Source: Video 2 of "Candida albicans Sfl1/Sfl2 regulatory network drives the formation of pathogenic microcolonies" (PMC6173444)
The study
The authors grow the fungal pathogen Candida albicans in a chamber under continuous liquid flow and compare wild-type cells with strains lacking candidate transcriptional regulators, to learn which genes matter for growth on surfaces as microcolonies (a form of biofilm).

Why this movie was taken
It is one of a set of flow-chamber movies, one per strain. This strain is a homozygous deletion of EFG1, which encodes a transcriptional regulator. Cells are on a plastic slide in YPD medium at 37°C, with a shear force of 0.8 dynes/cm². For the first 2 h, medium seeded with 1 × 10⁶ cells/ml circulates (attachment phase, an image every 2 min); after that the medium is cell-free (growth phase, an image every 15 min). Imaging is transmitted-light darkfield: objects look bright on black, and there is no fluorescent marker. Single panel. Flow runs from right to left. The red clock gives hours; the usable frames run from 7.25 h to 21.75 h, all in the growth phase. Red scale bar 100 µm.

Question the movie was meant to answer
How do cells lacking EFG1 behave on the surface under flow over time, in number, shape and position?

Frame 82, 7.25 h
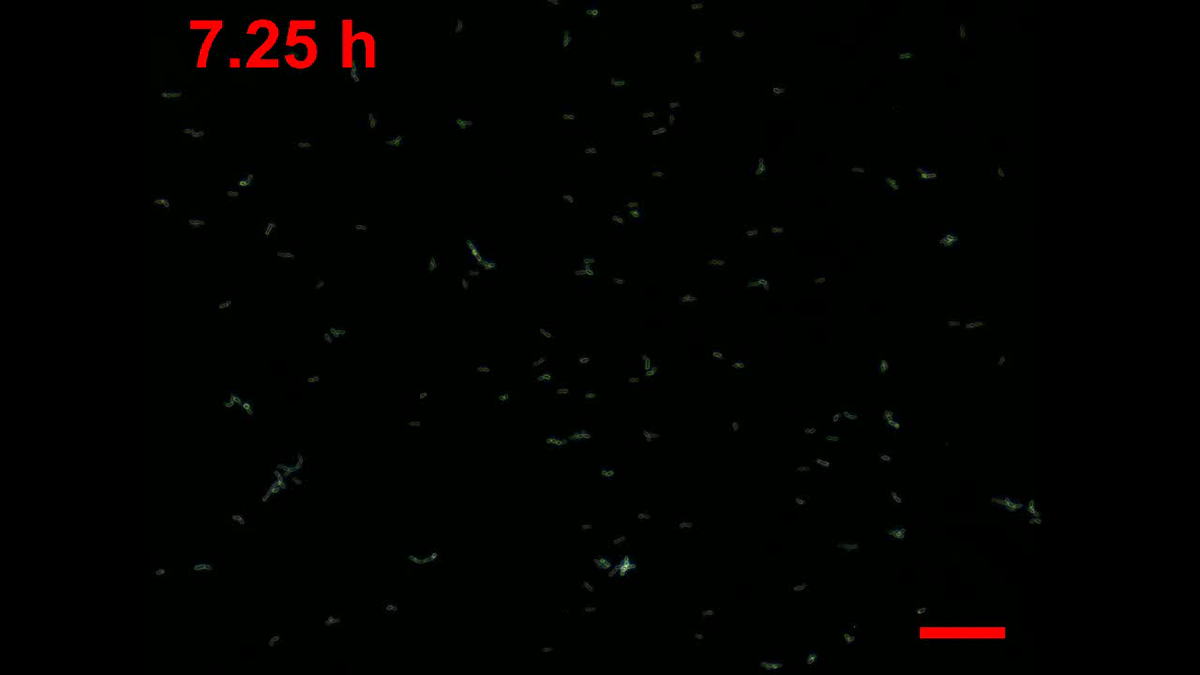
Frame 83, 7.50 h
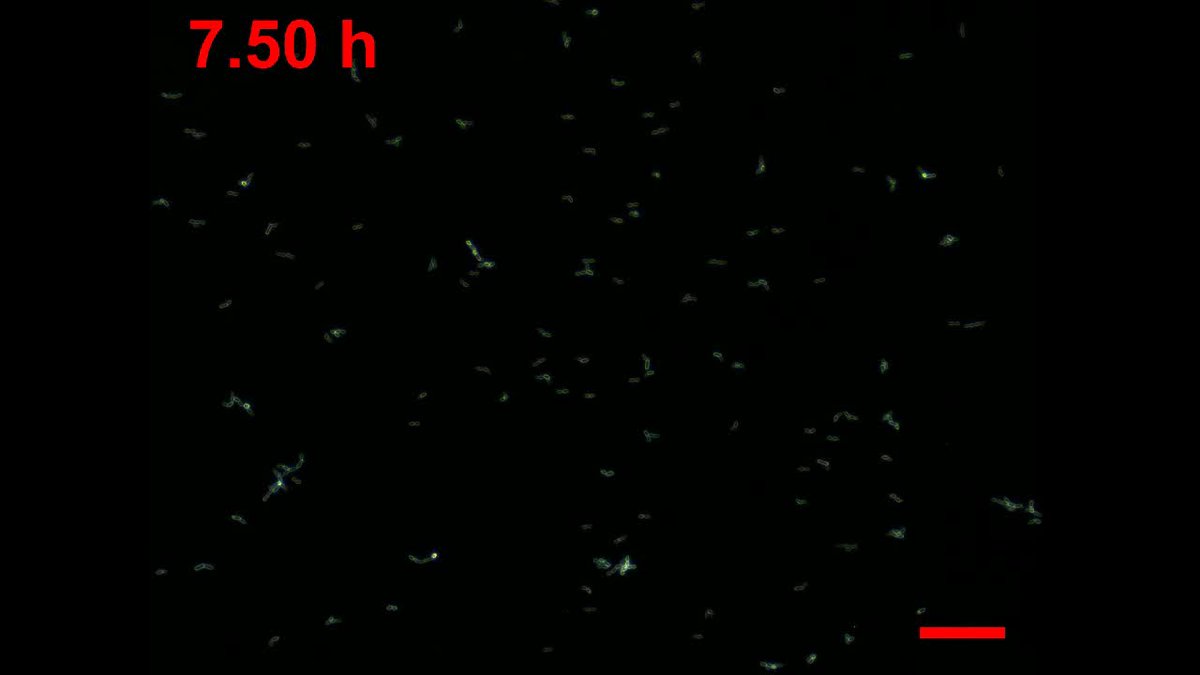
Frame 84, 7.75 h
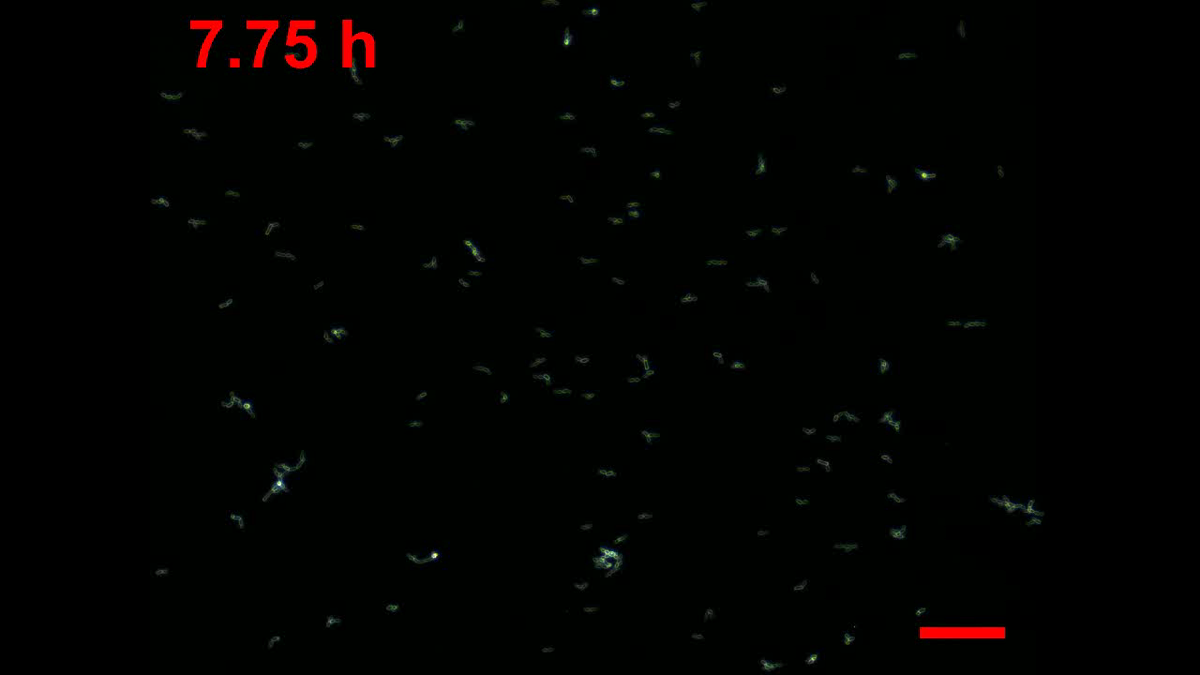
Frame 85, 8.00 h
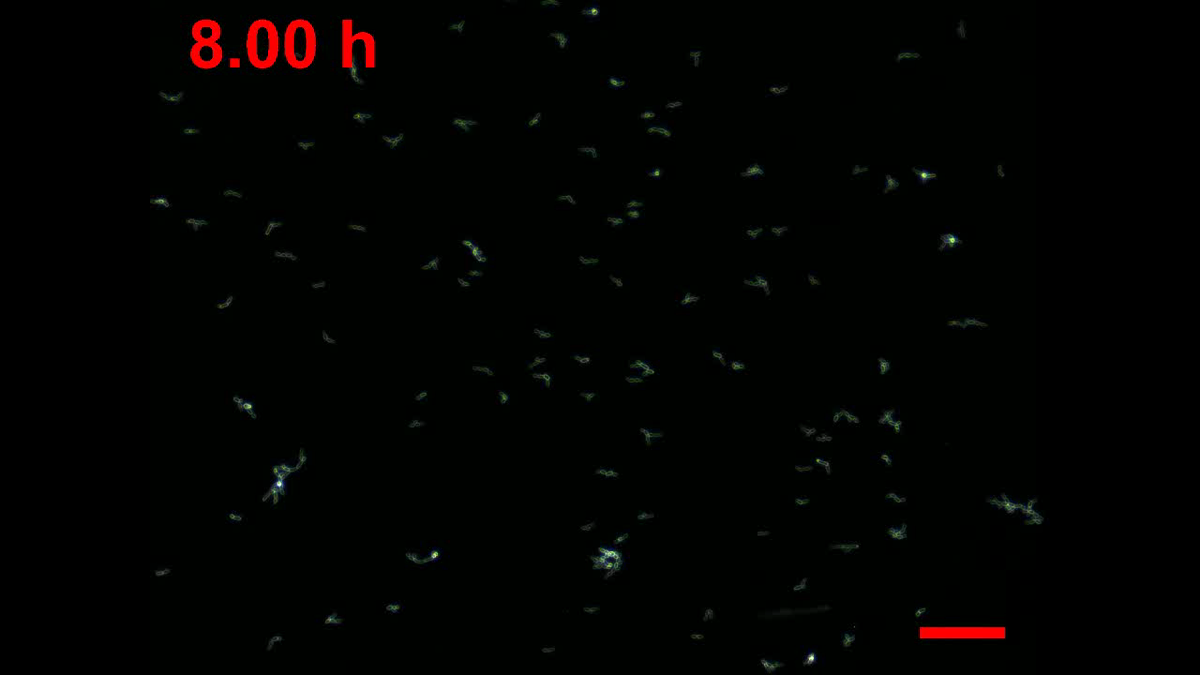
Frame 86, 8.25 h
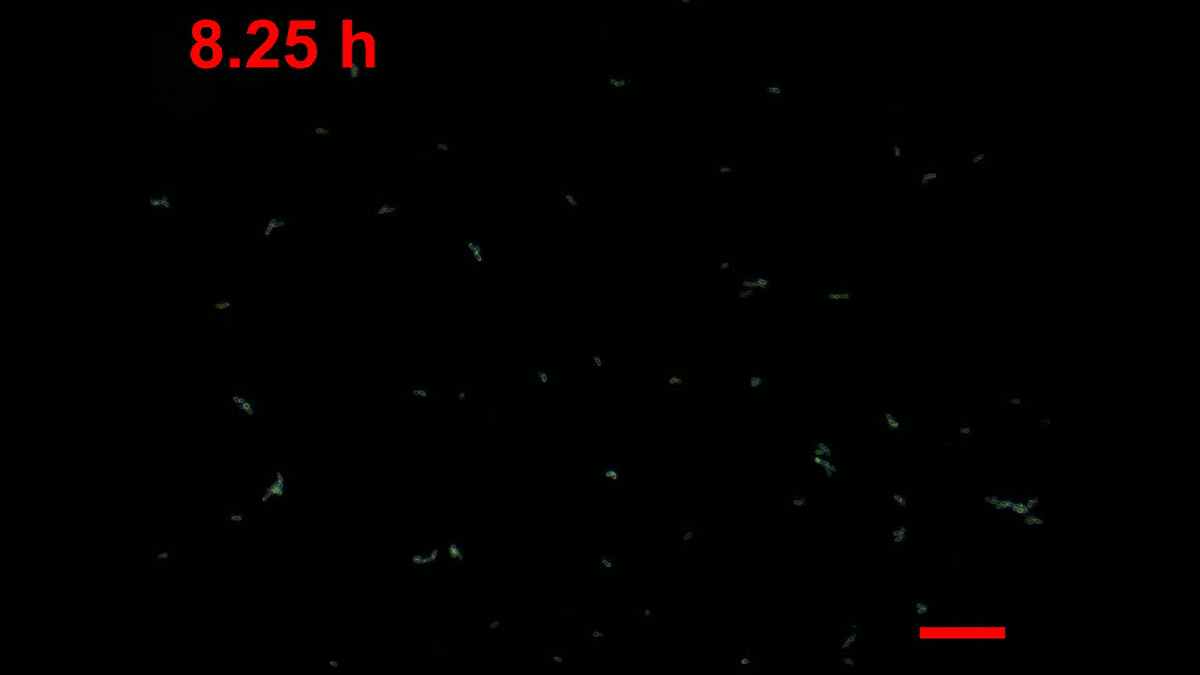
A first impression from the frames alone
A mature mutant layer is lost almost whole in one interval, leaving mostly single cells and pairs. From the earlier notes, coverage falls from about 36% to about 2% in 15 min, and frame 82 shows roughly 110 small, scattered units. About 70% lie where colonies stood against 55% expected by chance, so much of what is left may be re-deposited cells rather than roots of old colonies. Inference: the layer may fail cohesively, as a connected sheet peeling from a poorly adherent base, because individual weak cells would not all go together. Colonies of every size were lost, which argues against a simple drag threshold.

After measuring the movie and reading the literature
Mutant yeast layer lost in first detachment pulse
In one movie, a layer of Candida cells lacking EFG1 is almost completely lost within one 15-minute interval, and 16 further abrupt losses follow on the sparse cells left behind; similar though smaller sudden losses occur in the wild-type and rob1 movies, so a disturbance of the flow acting on poorly stuck cells is the likelier but untested cause.

What cannot be tested comes first: the cause was never imaged, there is one efg1 lane, and the files hold no flow record. The loss is seen; its mechanism is inferred.

Cells lacking EFG1 stick and grow here. By 7.00 h they cover 22-27% of the field as 151 separate objects. One frame later 0.5-1.2% is covered. All 24 blocks lose 88-98%, and 0 of 151 objects keep half their area. The field has not moved: correlation peaks at zero shift. The observation is real.

The reader suspected that many leftovers are new arrivals. That is partly right: contact with old biomass is only modestly above chance (65% against 52%; not significant at the widest tolerance), and 32 of 124 units sit on formerly bare ground.

A connected sheet peeling off is less well supported. Frame 81 is not one sheet, and isolated objects vanished too. Moreover 7.25 h is the first of 17 intervals, out of 59, with more than 40% loss. The later 16 strike sparse single cells and pairs, for example 77 of 104 at 8.25 h and 37 of 37 at 16.75 h. In 8 of those 16, more new units arrived than in any quiet interval. A passing flow disturbance would do this.

The other movies fit in part. Wild type shows 7 single-interval losses of about 25-35% by 8.5 h, and rob1 shows 19 above 15%. Abrupt losses occur in 5 of 5 movies, but a dense layer disappears almost whole in 0 of 5.

Several measurements count against my reading. Spacing is only marginally regular in efg1 (p=0.043) and not in the other five lanes. Gain at 7.25 h is small relative to the biomass lost, and after 18 h gains match background. Later losses fall partly on freshly settled cells: 3% of units on bare ground persist through 8.25 h against 30% of the rest, so later episodes may differ in kind from the first. I therefore put the flow disturbance at about 60%.

The 94% loss, against about a third in dense WT and rob1 fields, suggests weak adhesion, but disturbance strength is unknown and no step precedes 7.25 h, so genotype and age are untested.

The source paper says only that efg1 cells failed to remain adhered; Figs 1 and 5 show no efg1 flow data. The nearest paper, from the same lab, reports a late adhesion-maintenance defect in efg1 at 23°C. Whole-biofilm release at 8-9 h is known in wild type, and bubbles can strip biofilm. What is left is an abrupt form in one lane, and a caution: losses in the efg1, WT and rob1 movies are episodic, whereas the 2017 methods paper calls detachment continuous.

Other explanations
(a) Intrinsic age-dependent failure of a cohesive efg1 layer under normal shear, about 15%. For: 20 of 20 earlier intervals without a step, then near-total loss; whole-biofilm release at 8-9 h is known in wild type (PMC2647545). Against: frame 81 holds 151 separate objects, not one sheet, and small isolated ones went too; no block-wise precursor; 16 later losses hit sparse cells. Not excluded for 7.25 h alone.
(b) Age weakens the layer and a disturbance triggers release, about 15%. Cannot be separated from the main explanation, because no disturbance is visible between 2.25 and 7.00 h.
(c) Detached upstream biomass scours the field, about 8%. Explains joint loss and gain, less well the repeated loss of sparse cells.
(d) Stage move, refocus, splice or lane swap, about 1%. Against: zero-shift peak, in-register clusters, sharp cells.
(e) Programmed dispersal of yeast cells, about 1%. Against: synchronous, repeated and with resettling.

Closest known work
Nearest: PMC6707306 (opened), same lab and method. Δefg1 has normal biomass at 2 h, WT-like detachment early (0-5 h), then net loss in late growth (-0.63 against +4.87 in WT) from reduced adhesion maintenance. Same: normal early layer, later loss. Differs: 23°C, averaged rates of at least 3 experiments; no one-interval loss in the passages read. Left as new: only the abrupt form, at 37°C, in one lane.
PMC2647545 (opened): wild-type biofilm in silicone tubing weakens from 1-2 h and is displaced whole at 8-9 h, in more than 100 experiments. Same: near-total release at similar age. Differs: filamentous wild type, silicone, 0.016 dynes/cm², visible flaps.
PMC5715965 (opened): this system; states detachment is continuous, unlike discontinuous bacterial dispersal, and that 37°C fields are unrepresentative. Differs: losses here are episodic.
PMC5460265 (opened in part): a passing air bubble removes and rearranges early Pseudomonas biofilm. Differs: bacterium, deliberate bubble.
PMC6581863 (opened in part): efg1 forms a thin yeast-cell layer. PMC10343153 (abstract only): ALS3 expression improves efg1 adhesion.

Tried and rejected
Stage shift or splice: rejected. Block-wise precursor before 7.25 h: none of note. Strict periodicity: marginal in efg1 (p=0.043), not significant in 5 of 5 other lanes; a naive null gave p<0.001 in efg1 and was set aside because it allowed adjacent episodes. Shared clock time: not supported, WT steps begin at 2.75 h, though WT lost 9-17% in the intervals just after 6.75 h. In-place overlap at 6 px dilation: not significant. Rob1 frame times were first 3 h too early and were corrected from its burned-in clock. The ndt80 list rests on very few cells (fewer than about 10 objects after 4 h).

